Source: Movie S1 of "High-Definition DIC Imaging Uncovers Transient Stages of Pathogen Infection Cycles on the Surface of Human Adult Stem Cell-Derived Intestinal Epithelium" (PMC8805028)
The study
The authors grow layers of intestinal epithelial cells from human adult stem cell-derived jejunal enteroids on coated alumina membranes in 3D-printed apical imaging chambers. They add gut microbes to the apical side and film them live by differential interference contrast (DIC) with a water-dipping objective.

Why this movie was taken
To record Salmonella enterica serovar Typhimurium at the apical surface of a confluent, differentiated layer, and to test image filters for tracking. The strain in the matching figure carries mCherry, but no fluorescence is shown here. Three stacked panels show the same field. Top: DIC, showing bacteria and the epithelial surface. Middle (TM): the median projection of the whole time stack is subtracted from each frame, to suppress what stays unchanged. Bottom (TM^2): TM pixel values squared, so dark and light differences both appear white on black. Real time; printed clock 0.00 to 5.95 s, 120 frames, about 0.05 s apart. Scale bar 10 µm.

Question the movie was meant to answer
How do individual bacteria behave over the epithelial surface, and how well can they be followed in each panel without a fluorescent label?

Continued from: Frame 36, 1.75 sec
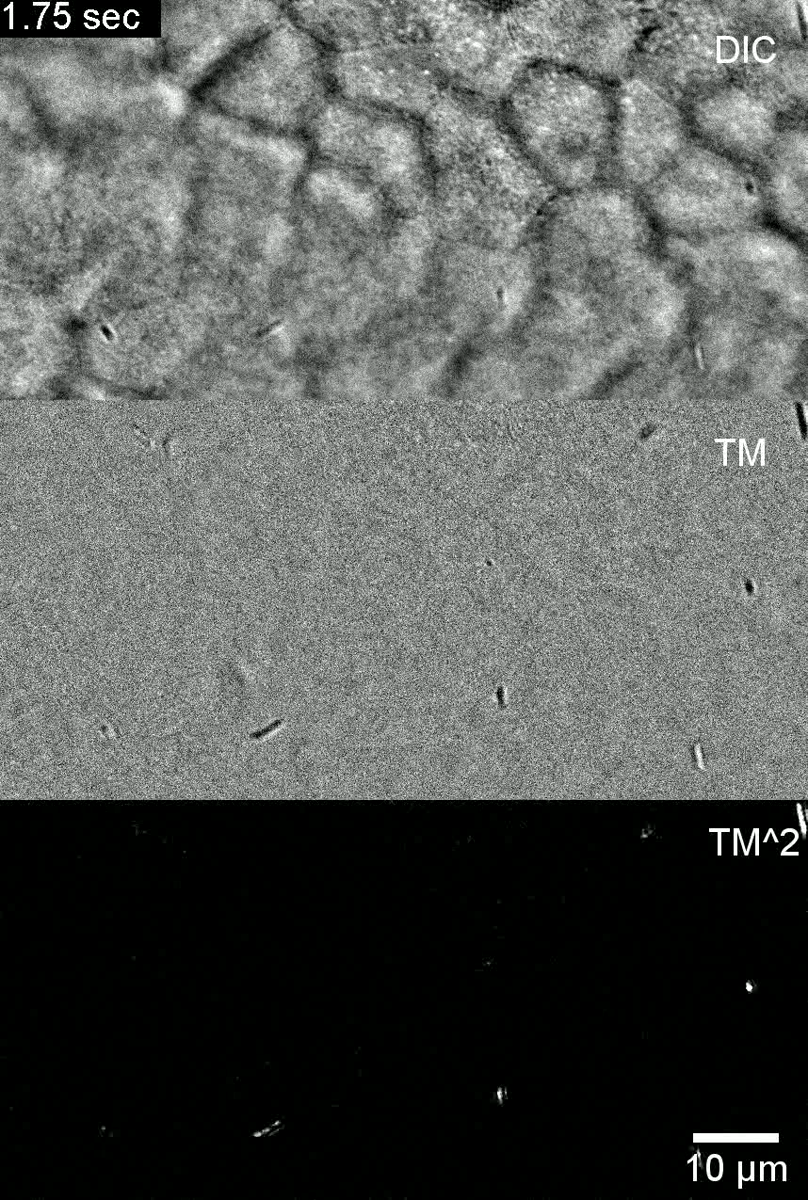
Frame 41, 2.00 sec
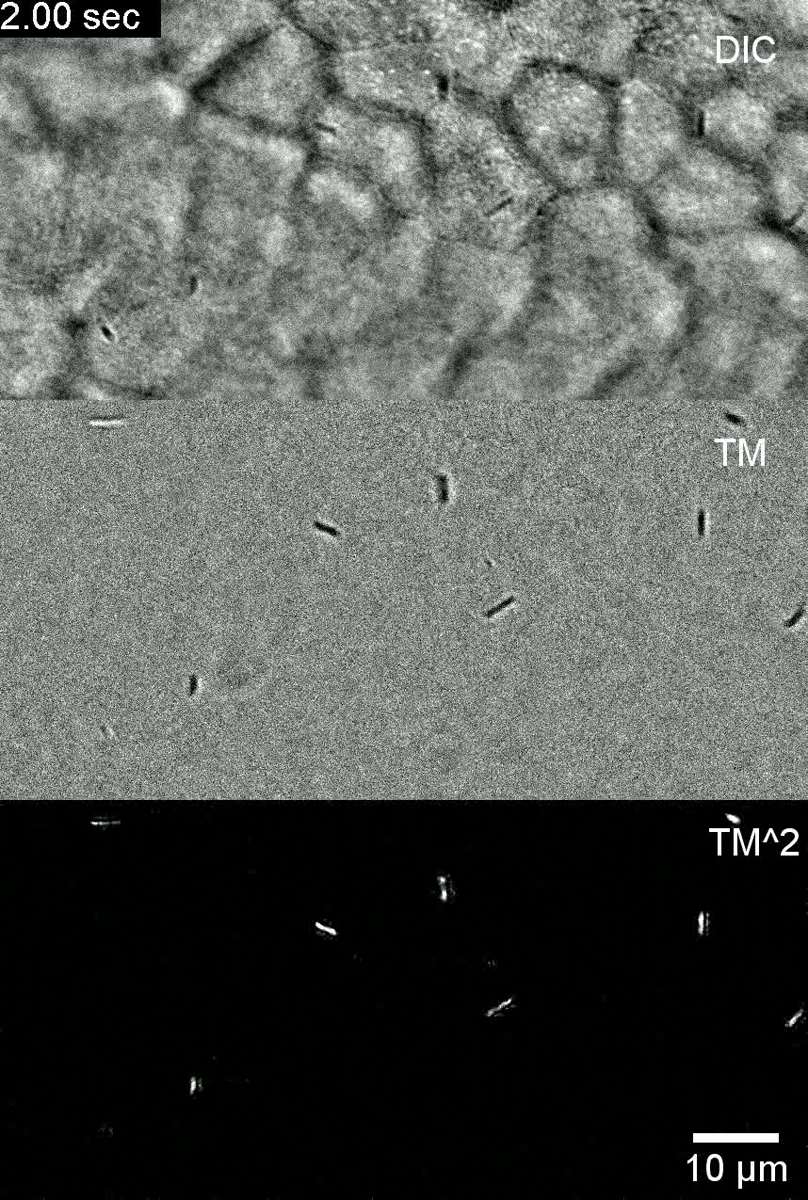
Salmonella's high speed now looks mainly self-generated. Rods heading in opposite directions cover the epithelium equally fast (about 110 µm/s), and others at oblique headings make 100-120 µm/s, so flow adds little. Warm medium may help explain this, though a calibration error is possible. Two rods sharpen from faint blurs about 5 µm apart, then diverge. Two others cross the same spot about 0.1 s apart, undeflected.

Three swimmers reverse contrast in TM. One goes from bright to dark, almost vanishing at 1.85 s, while its heading stays steady; another, going the opposite way nearby, changes from dark to bright. They are probably crossing the focal plane, perhaps because they follow the uneven enterocyte surface. At the crossover the first is lost in TM^2, which also discards the sign, so tracking would break there.

The docked rod's TM trace strengthens briefly and then fades, consistent with rocking; the smudge broadens nearly in place. No new docking is visible.

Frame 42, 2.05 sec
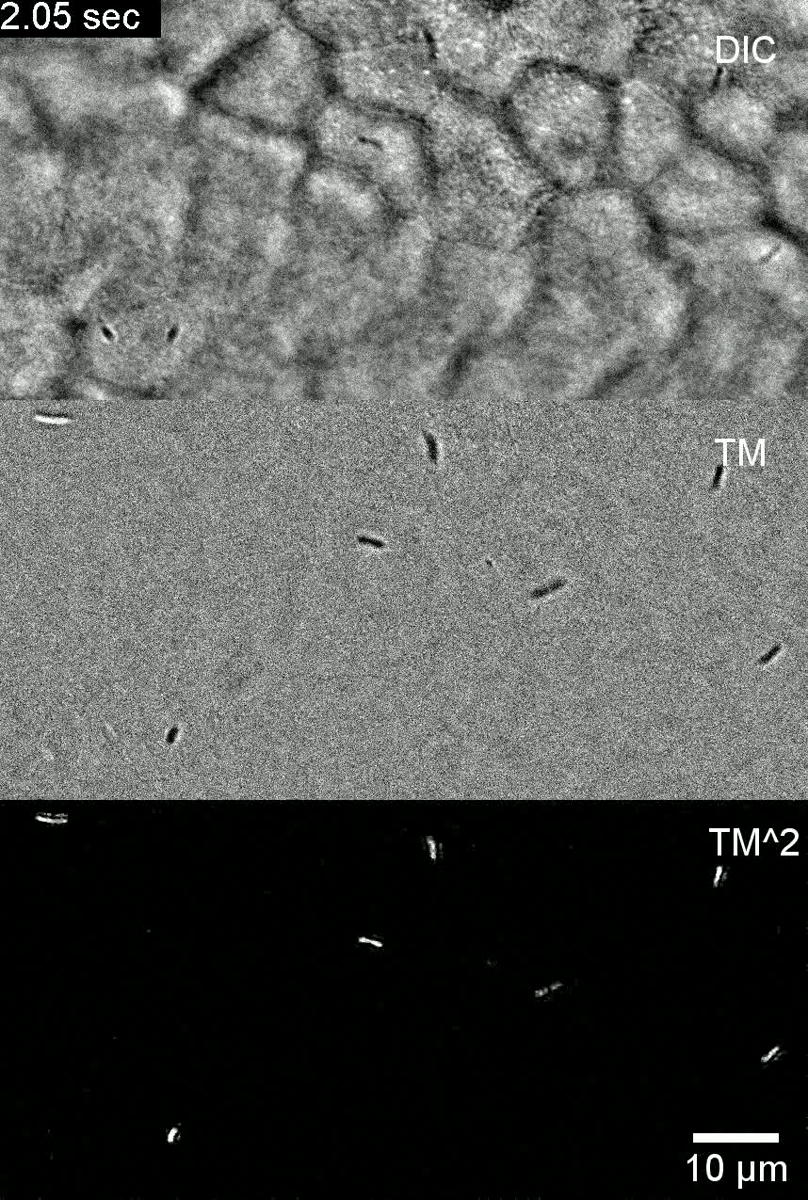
Salmonella keeps cruising, and seven bacteria that can be matched between the two frames each advance about 5-6 µm in 0.05 s (roughly 95-130 µm/s). Their headings fan out in several directions, so this narrow speed range again points to flagellar propulsion with little help from flow. The body axes of several rods swing by about 10-15° without obvious slowing, as wobble against a flagellar bundle would produce, although one step cannot exclude real turning.

One fast rod loses contrast and nearly disappears into the enterocyte texture in DIC. It is a blurred bar in TM and breaks into fragments in TM^2, where automated detection might count it twice. It is probably tilting or leaving focus, either into the fluid or along an uneven apical surface. Another swimmer comes within about 8 µm of the docked rod, which holds its place and is almost lost from TM^2. No swimmer visibly stops or docks.

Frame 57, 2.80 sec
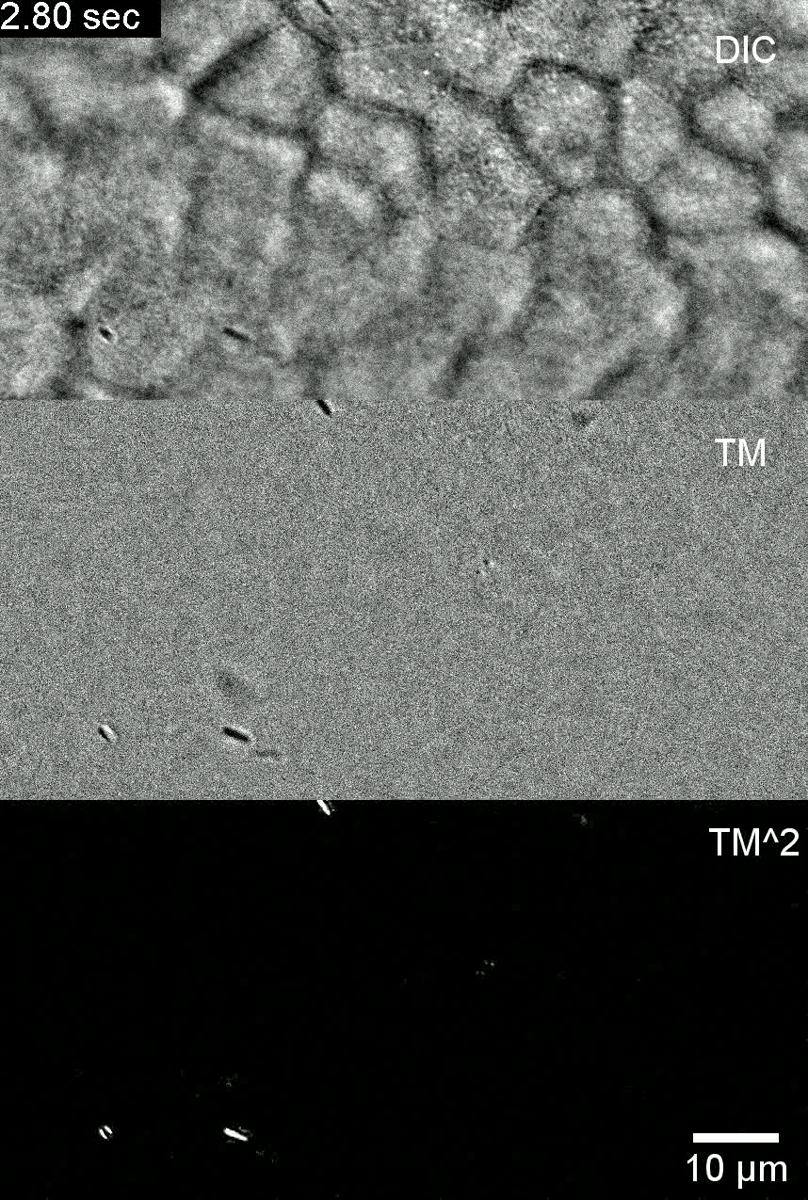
The docked Salmonella is knocked off its resting place and springs back, strong evidence that it is tethered. At 2.20 s, with no visible neighbour, it turns by about 35° with little shift in position, then settles. At 2.65-2.70 s a swimmer at about 100 µm/s brushes past; the held rod is displaced by about 1.3 µm and turned by about 40°, yet by 2.75 s it is back while the swimmer leaves without it. An elastic anchor, such as a pole, fimbria or flagellum held by the enterocyte or its mucus, would do this. Its own flagella could drive the earlier swing; contact or the neighbour's flow probably caused the second. A rod about 15 µm away at 2.80 s is a different swimmer.

The smudge turns from steep to nearly crosswise and back while staying within a few micrometres, so it is probably a defocused bacterium that turns without swimming away.

One swimmer runs almost straight for about 50 µm in 0.5 s, then fades, probably leaving focus. Two others follow similar routes in from one edge and reverse from bright to dark, as expected over a sloping apical surface. A pinpoint flickering in place could be a granule or particle. Fewer swimmers remain, probably by chance.

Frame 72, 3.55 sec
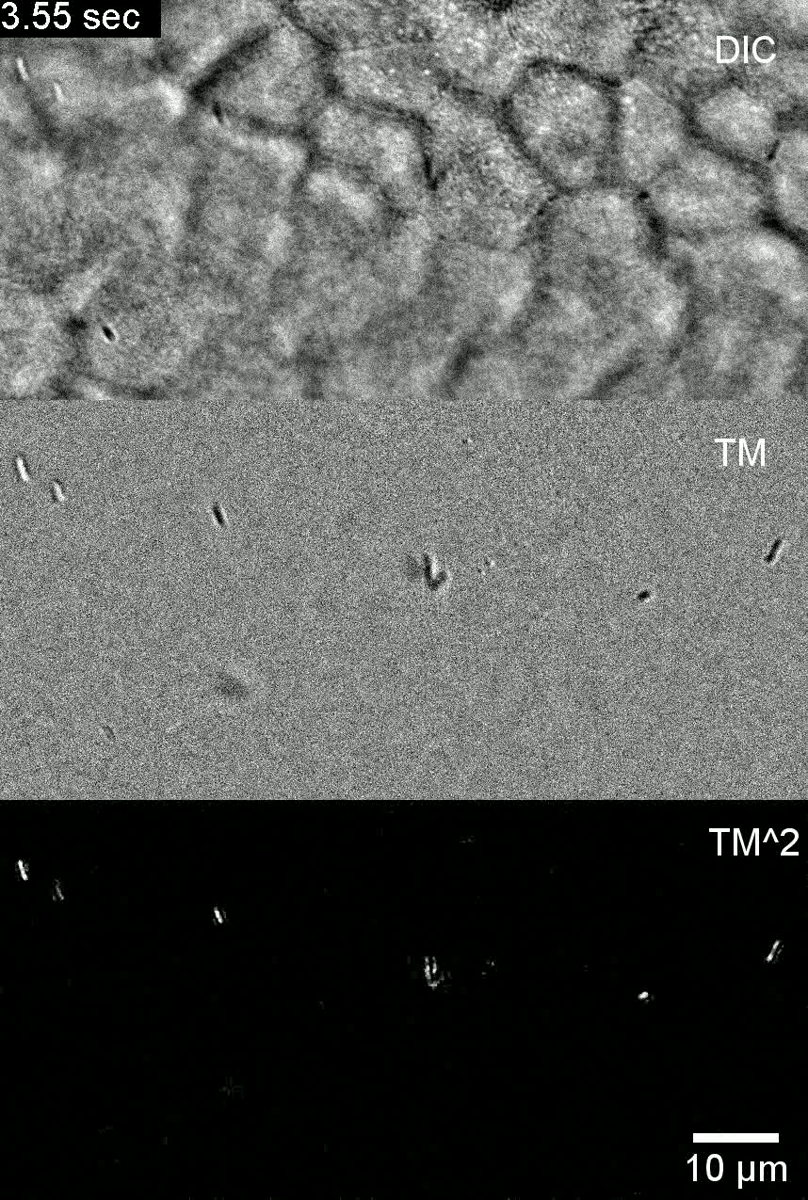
Salmonella traffic over the enterocytes recovers to about eight swimmers by 3.55 s, so the earlier thinning was probably chance rather than loss to docking. The rod that was about 15 µm from the docked bacterium swims past it, no nearer than about 9 µm, at about 105 µm/s. The fastest so far makes about 155 µm/s for 0.2 s as it sharpens from a blur to a rod. At the other extreme, one makes only 60-70 µm/s while its path bends by about 30°, perhaps through stronger drag near the epithelium or weaker flagellar thrust.

A crosswise rod at 3.20 s curves clockwise through about 60° at 75 µm/s and fades. A steep rod about 5 µm from that place at 3.30 s is not the same cell tumbling: it entered from the field edge at 3.25 s and then runs on at about 100 µm/s, turning bright and then dark. At 3.55 s it, a faster rod and a slow blurred bacterium overlap over one enterocyte border, probably at different depths; TM shows a V and TM^2 only fragments.

The docked rod keeps its place after another swimmer passes within about 5 µm. The smudge still turns without leaving, and the pinpoint persists, favouring a fixed granule.

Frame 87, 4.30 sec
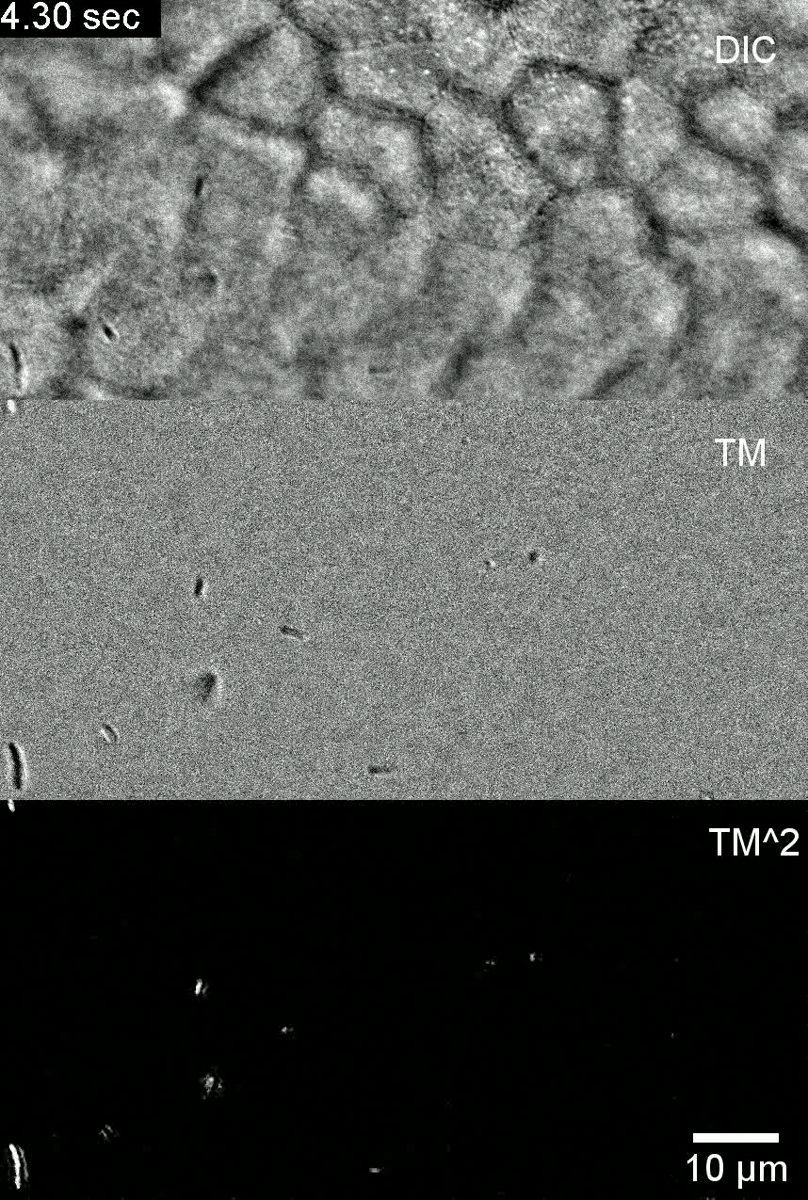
The overlapping Salmonella prove to be three independent swimmers that pass without sticking: one leaves at about 130 µm/s, another leaves roughly the opposite way at about 100 µm/s as a defocused spot, and the blurred one makes only 45-60 µm/s, sharpens by 3.80 s and then fades. They were probably crossing at different depths, the slowest with weaker thrust or more surface drag.

The smudge stays within about 3 µm but rotates from crosswise to nearly upright, then darkens enough by 4.30 s to show in DIC and TM^2. This strengthens its reading as a bacterium, now nearing focus; Brownian rotation or weak flagellar activity could turn it without propelling it away.

The docked rod's TM trace flares at 3.80 s, fades and returns while its DIC position holds, so rocking continues without release. At 4.05 s two nearly parallel rods pass about 3 µm apart in opposite directions and separate without obvious deflection.

A curved rod about 5.5 µm long, perhaps nearing division, appears at the field edge. TM^2 splits its light and dark flanks into parallel stripes, risking a double count. No new docking is visible.

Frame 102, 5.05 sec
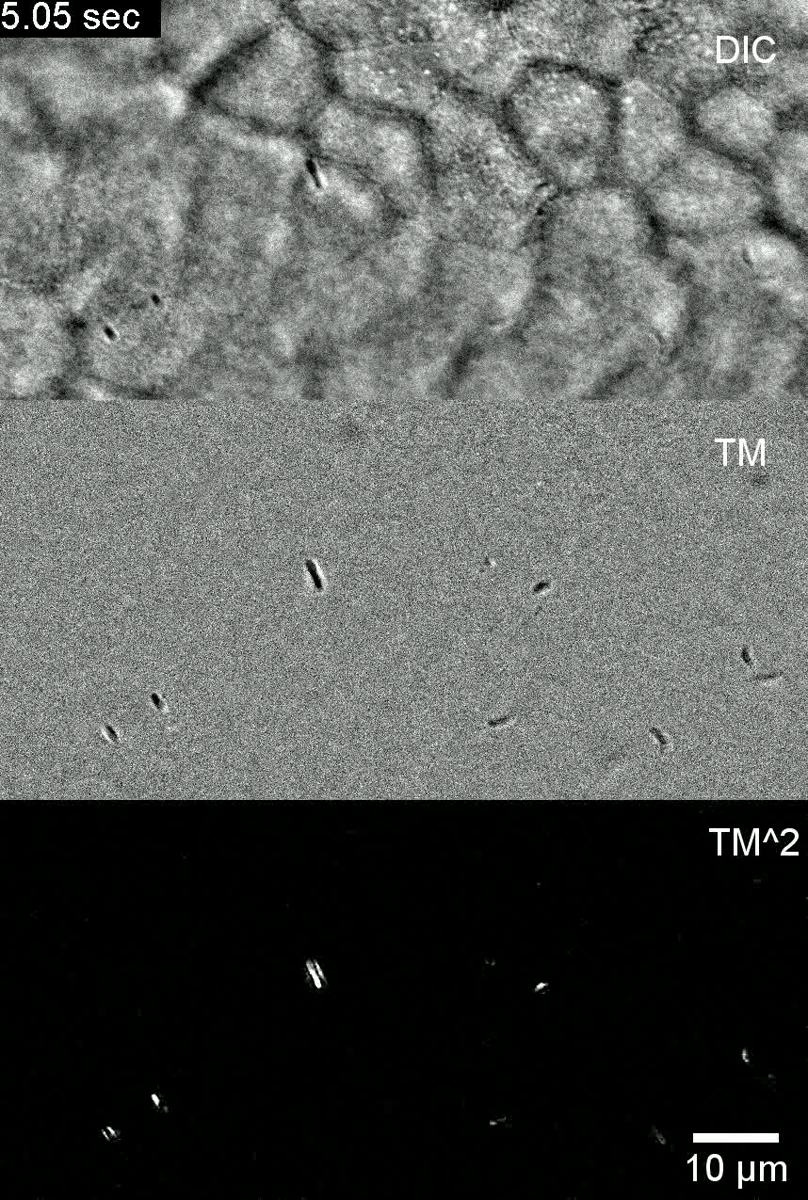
A candidate new attachment appears near the docked Salmonella. The smudge darkens and compacts by 4.55 s, then fades and shifts. At 4.80 s two faint blurs lie side by side; by 4.85 s a short, sharp rod shows in DIC about 8 µm from the docked one, and a blur persists beside it until about 4.90 s before fading out. That overlap favours a second bacterium arriving as the smudge left focus, although two halves of one steeply tilted cell remain possible. The sharp rod moves less than 1 µm from 4.90 to 5.05 s, as expected for early reversible contact, but this is too brief to call docking.

Another Salmonella at about 130 µm/s passes against the end of the docked rod at 4.55 s and is at the field edge by 4.65 s without having carried it off. TM and TM^2 lose the docked rod at 4.70 s, though DIC keeps it.

A small swimmer holds about 115 µm/s while its path curves steadily clockwise through roughly 130°, the near-surface arc expected from counter-rotation of body and bundle. A larger rod creeps at about 10-30 µm/s until 4.65 s, then runs at 50-60 µm/s across enterocyte borders, perhaps freed from drag or brief contact. TM^2 splits it into stripes, again risking double counting.

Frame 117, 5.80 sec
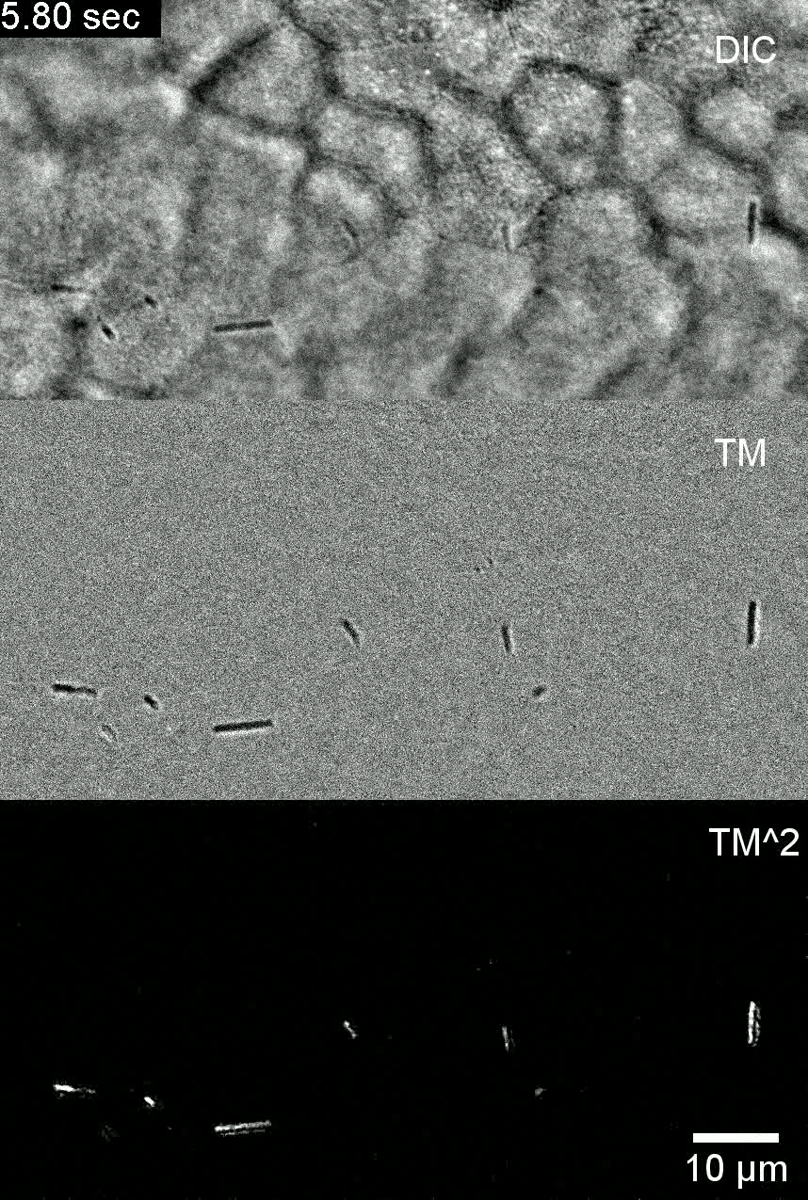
A second Salmonella now appears loosely held, at the margin of the same enterocyte as the docked one. It drifts only about 1 µm in 0.75 s and stays in focus, which strengthens the case for early reversible attachment, although a weakly motile cell resting in surface material would look similar; neither position nor duration shows invasion. A swimmer coming in at about 60-95 µm/s almost stops beside the pair (about 15 µm/s at 5.60-5.65 s, 2-3 µm from the second rod), then leaves at about 75 µm/s. Brief contact or local drag could cause this; in other work, transient stops during near-surface swimming need neither type 1 fimbriae nor the type III system (PMC3406100).

The docked rod swings 10-15° while that swimmer is close, with a strong TM trace that fades by 5.80 s; its DIC position holds.

The larger rod leaves at about 45 µm/s. A rod about 7 µm long, probably elongated before division, averages about 95 µm/s while its path bends by roughly 45° anticlockwise and it turns from bright to dark in TM, as expected on crossing the focal plane. Its length evidently does not prevent fast propulsion. The notched rod near the edge is two swimmers in line, the one that paused and another that came up behind it; they are separate at 5.75 s.

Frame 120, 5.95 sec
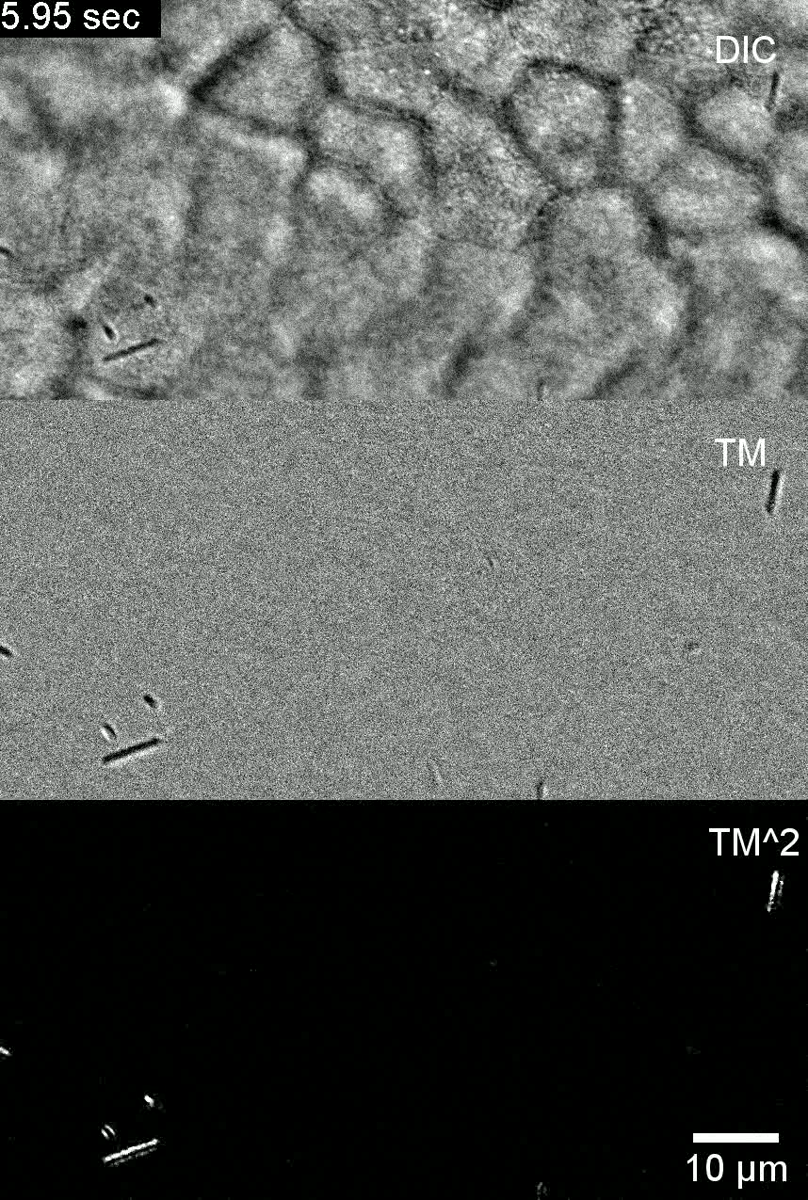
Salmonella ends the movie split between rapid swimming and holding at the enterocyte surface. The second short rod stays in focus without measurable movement, now about 1 s after appearing. That strengthens early attachment, but cannot show whether it is reversible or precedes invasion.

The docked rod nearly vanishes from TM, then reappears at 5.95 s as the long swimmer comes within about 2-3 µm. The neighbour's flow may rock it, although it also rocks alone. The long rod still averages about 90 µm/s, its axis swinging as expected from wobble.

The two swimmers that had lined up end to end run side by side about 3 µm apart, then converge at the field edge, independent cells rather than one dividing one.

Four others travel in different directions at about 95-135 µm/s. One reverses contrast in TM while keeping its heading, probably changing depth. TM therefore follows swimmers best; DIC remains necessary for attached bacteria, and TM^2 loses the faintest.

